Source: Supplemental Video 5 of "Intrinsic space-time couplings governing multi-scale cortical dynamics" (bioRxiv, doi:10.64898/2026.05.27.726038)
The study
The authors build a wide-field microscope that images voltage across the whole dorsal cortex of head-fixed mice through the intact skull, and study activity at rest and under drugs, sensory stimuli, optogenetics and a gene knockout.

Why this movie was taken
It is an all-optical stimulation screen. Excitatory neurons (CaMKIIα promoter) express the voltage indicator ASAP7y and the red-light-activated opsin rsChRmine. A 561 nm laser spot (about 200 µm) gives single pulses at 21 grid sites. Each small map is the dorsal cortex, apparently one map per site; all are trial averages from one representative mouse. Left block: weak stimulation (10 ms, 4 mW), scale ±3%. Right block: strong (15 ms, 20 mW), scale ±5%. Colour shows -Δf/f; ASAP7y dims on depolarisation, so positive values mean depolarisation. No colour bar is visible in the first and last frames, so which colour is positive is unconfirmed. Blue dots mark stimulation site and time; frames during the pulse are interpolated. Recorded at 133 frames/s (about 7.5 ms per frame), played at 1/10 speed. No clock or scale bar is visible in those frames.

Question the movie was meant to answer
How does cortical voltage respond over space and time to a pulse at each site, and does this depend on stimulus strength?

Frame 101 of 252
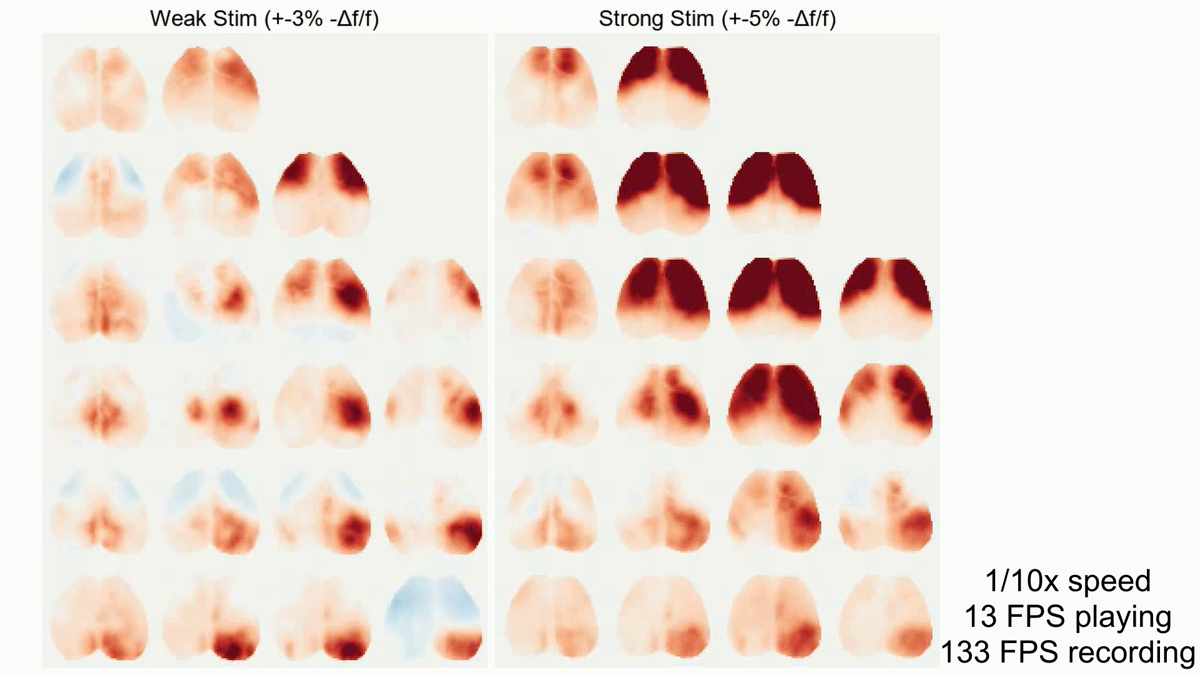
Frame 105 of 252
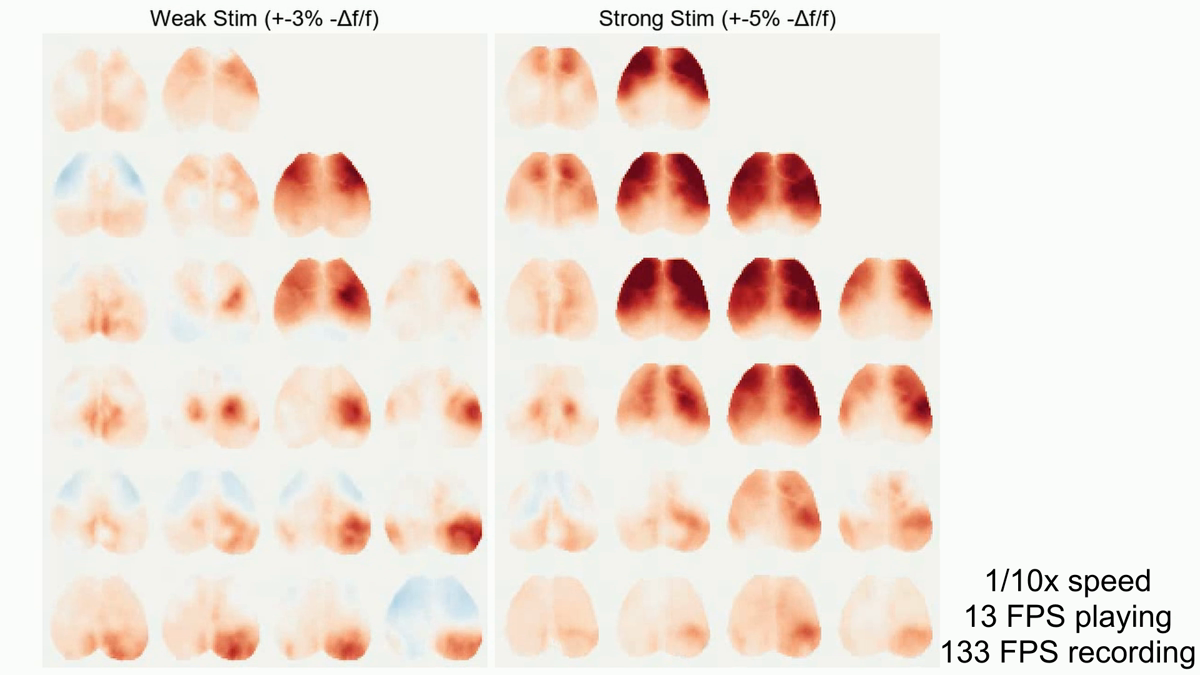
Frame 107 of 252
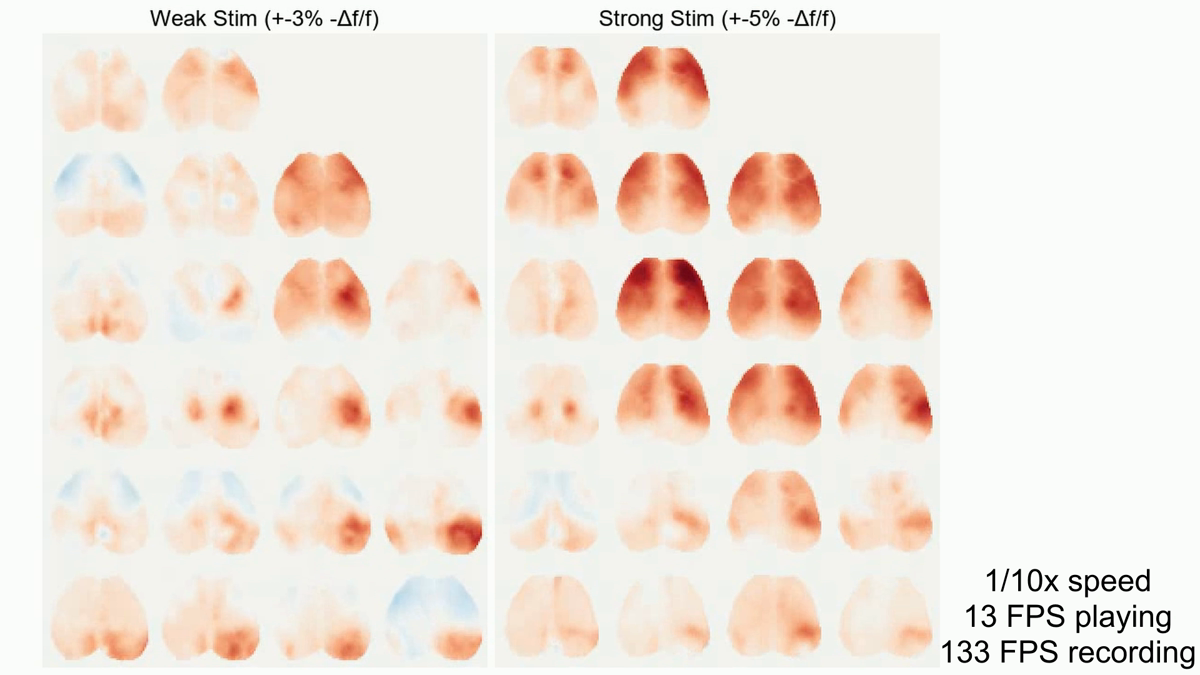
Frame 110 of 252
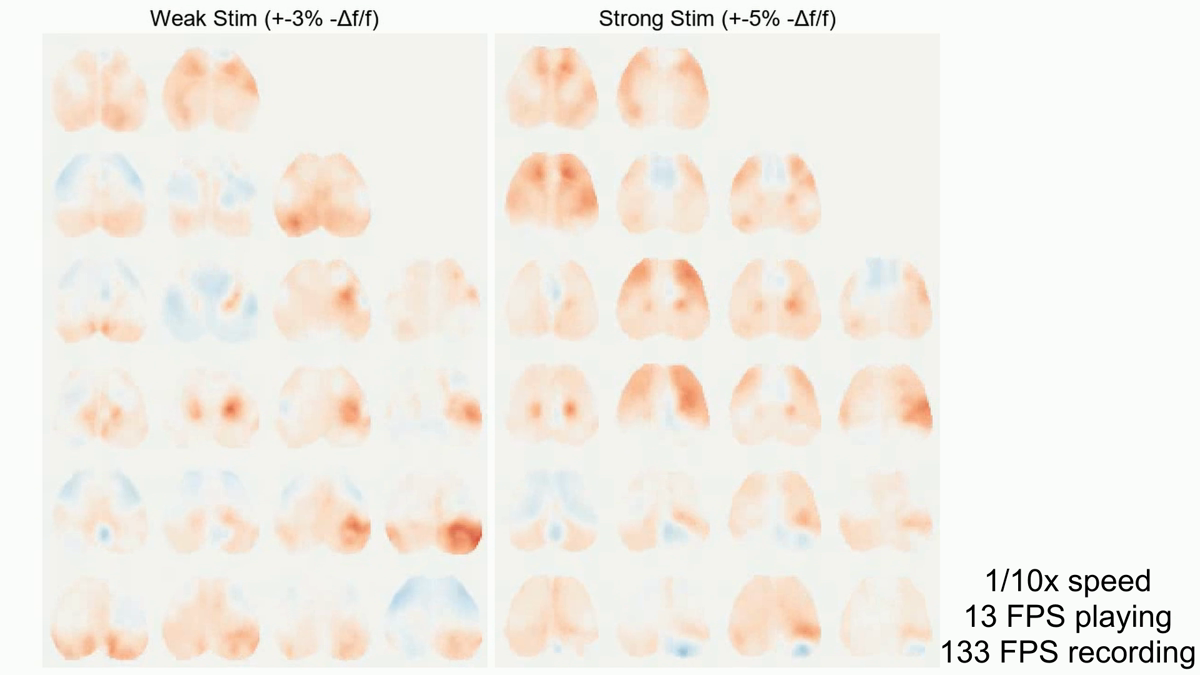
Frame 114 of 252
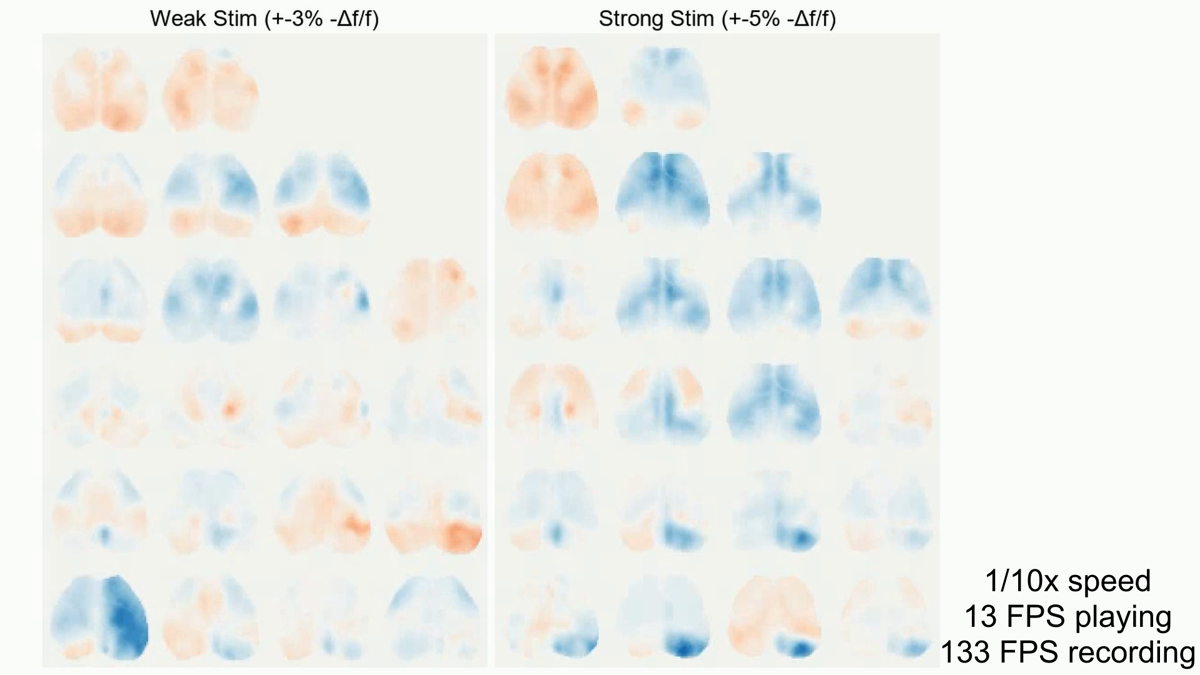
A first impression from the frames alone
The most excited frontolateral tissue undershoots least and rebounds first. Seen: both frontolateral territories saturate positively at 101-103, stay as pale mirror patches inside a deep surrounding undershoot at 118-140, then cross first into depolarisation at 144-145. Posterior cortex, barely depolarised at 101-103, goes deeply negative. Inference: cell-intrinsic afterhyperpolarisation should be deepest where firing was strongest, so the undershoot looks more like lost thalamic or long-range drive. Residual excitation or slow opsin current could also hold the lit patch up, but explains the opposite patch less easily.

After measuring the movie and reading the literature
Frontolateral cortex dips little after strong drive
After strong light pulses that saturated front-side mouse cortex, the front-side areas usually dipped below rest less than the tissue behind them (6 of 7 pulse sites in sign, only 3 of 7 clearly on both sides of the brain), but the most excited tissue does not generally dip least, and the paper already plots most of this.

A strong pulse to right frontolateral cortex (row 2, site 3) drives both frontolateral fields past the +5% limit, then the whole dorsal cortex falls below rest for about 150 ms. The first reader saw the frontolateral fields stay pale and recover first. In this map that is real: undershoot is -1.1/-1.9% frontolaterally against -3.3/-3.5% in parietal cortex, beyond 84 of 84 late-frame contrasts, with recovery at 211-223 ms against 248 ms parietal and 284-293 ms visual.

Across the seven strong maps whose frontolateral fields clip, the dip is shallower there in six of seven by sign, but clearly so on both sides in only three. Recovery ahead of parietal cortex on both sides holds in two of seven, ahead of visual cortex in six. Row 3 site 4, offered as support, is reversed.

The rule 'most excited dips least' does not stand. The test it needs, unclipped peak amplitude, cannot be run: half the cortex clips in the key map, including parietal tissue that dips deeply, and Fig. 5h also clips. Whole-map correlation supports the rule in two of seven maps and opposes it in five. The weak pulse at the same site is reversed. At a fixed pixel, more excitation goes with a deeper dip in 692 of 692 pixels across 41 maps. Against my own reading, inside clipped tissue the more slowly decaying pixels dip less in seven of seven maps.

I favour, at 55%, a regional impulse response under strong drive. Five of five selected large-wave maps share nearly the same undershoot pattern (rho 0.86-0.93), and the dip grows less steeply with drive frontolaterally. The weak block does not show it: three of five maps one way, two the other, none beyond noise. A bilateral slow excitatory tail would also fit. Opsin current confined to the lit patch fits poorly, because the lit side dips more in seven of seven. Inhibition, afterhyperpolarisation and lost thalamic drive are all untested; Claar et al. make thalamic involvement plausible. A left visual patch may partly be a light response, despite ambient light.

The preprint holds most of this. Extended Data Fig. 9g-h shows the anterior-first rebound wave; 9l plots an anterolateral response with almost no undershoot beside a posterior one of about -3%, averaged over six mice. What remains unreported is that the frontolateral dip did not grow with strength at its own site while the parietal dip tripled. That is one of five sites in one mouse, so I score it low. Unclipped traces with trial counts, across mice, would settle it.

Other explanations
1. Lost thalamic or long-range drive (first reader): untested here, perhaps 35% as part of the posterior dip. For: deep V1 dip after little depolarisation; Claar et al. report cortical and thalamic off periods and suppression in some non-stimulated areas. Against the argument offered: at a fixed pixel more drive goes with a deeper dip (692 of 692). This does not separate afterhyperpolarisation, GABA and disfacilitation.
2. Bilateral slow excitatory tail in AL cancelling the dip: about 30%. For: rho positive within clipped tissue at frame 107 in 7 of 7 maps; left AL falls below zero later than parietal in the key map (106 vs 89 ms), but not in the other maps by more than about one sample, except in none clearly. Cannot be excluded without unclipped traces.
3. Slow opsin current at the lit patch: about 5%. Against: right (lit-side) AL dips more than left in 7 of 7 AL-saturating strong maps.
4. Visual response to laser light in left V1: about 25%, for V1 only. For: left V1 -2.9 vs right -1.4% at strong row 1 site 2. Against: ambient light used to reduce it. No no-opsin control is shown in the movie.
5. Noise or clipping: the key-map contrast exceeds 84 of 84 null windows and the undershoot is not clipped there; but 4 of 7 sites do not pass on both sides.
6. Evoked orofacial movement and reafference: untested.

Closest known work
The preprint's own EDF 9l and 9g-h (opened) are closest and cover the small frontolateral dip and the anterior-first rebound. 
PMC10328504 (Claar et al., eLife 2023; passages opened): electrical pulses to deep cortex in awake mice give brief excitation, about 125 ms off period and rebound, echoed in thalamus. Same: sequence, timing, remote suppression. Differs: spikes and EEG, no cortex-wide voltage map; no frontolateral exception in the passages read. 
Not opened, abstract only: PMC11913778 (awake GABA-A signalling mainly shunting), PMC12369306 (optogenetic rebound in V1). 
Left as new: only the one-site weak-to-strong comparison.

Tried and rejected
Ranking excitation with frames 92-94: interpolated and dot-contaminated; frames 101-107 used, which mix amplitude with decay. Intrinsic timescales from spontaneous movies: rejected, palette residuals 11-16 and coarse sampling. Weak row 6 site 1 (whole map saturated blue) excluded from the 41-map slopes as an outlier. Rank correlations are descriptive because pixels are autocorrelated. Within-pixel slopes mix strongly and weakly driven maps and use clipped excitation.

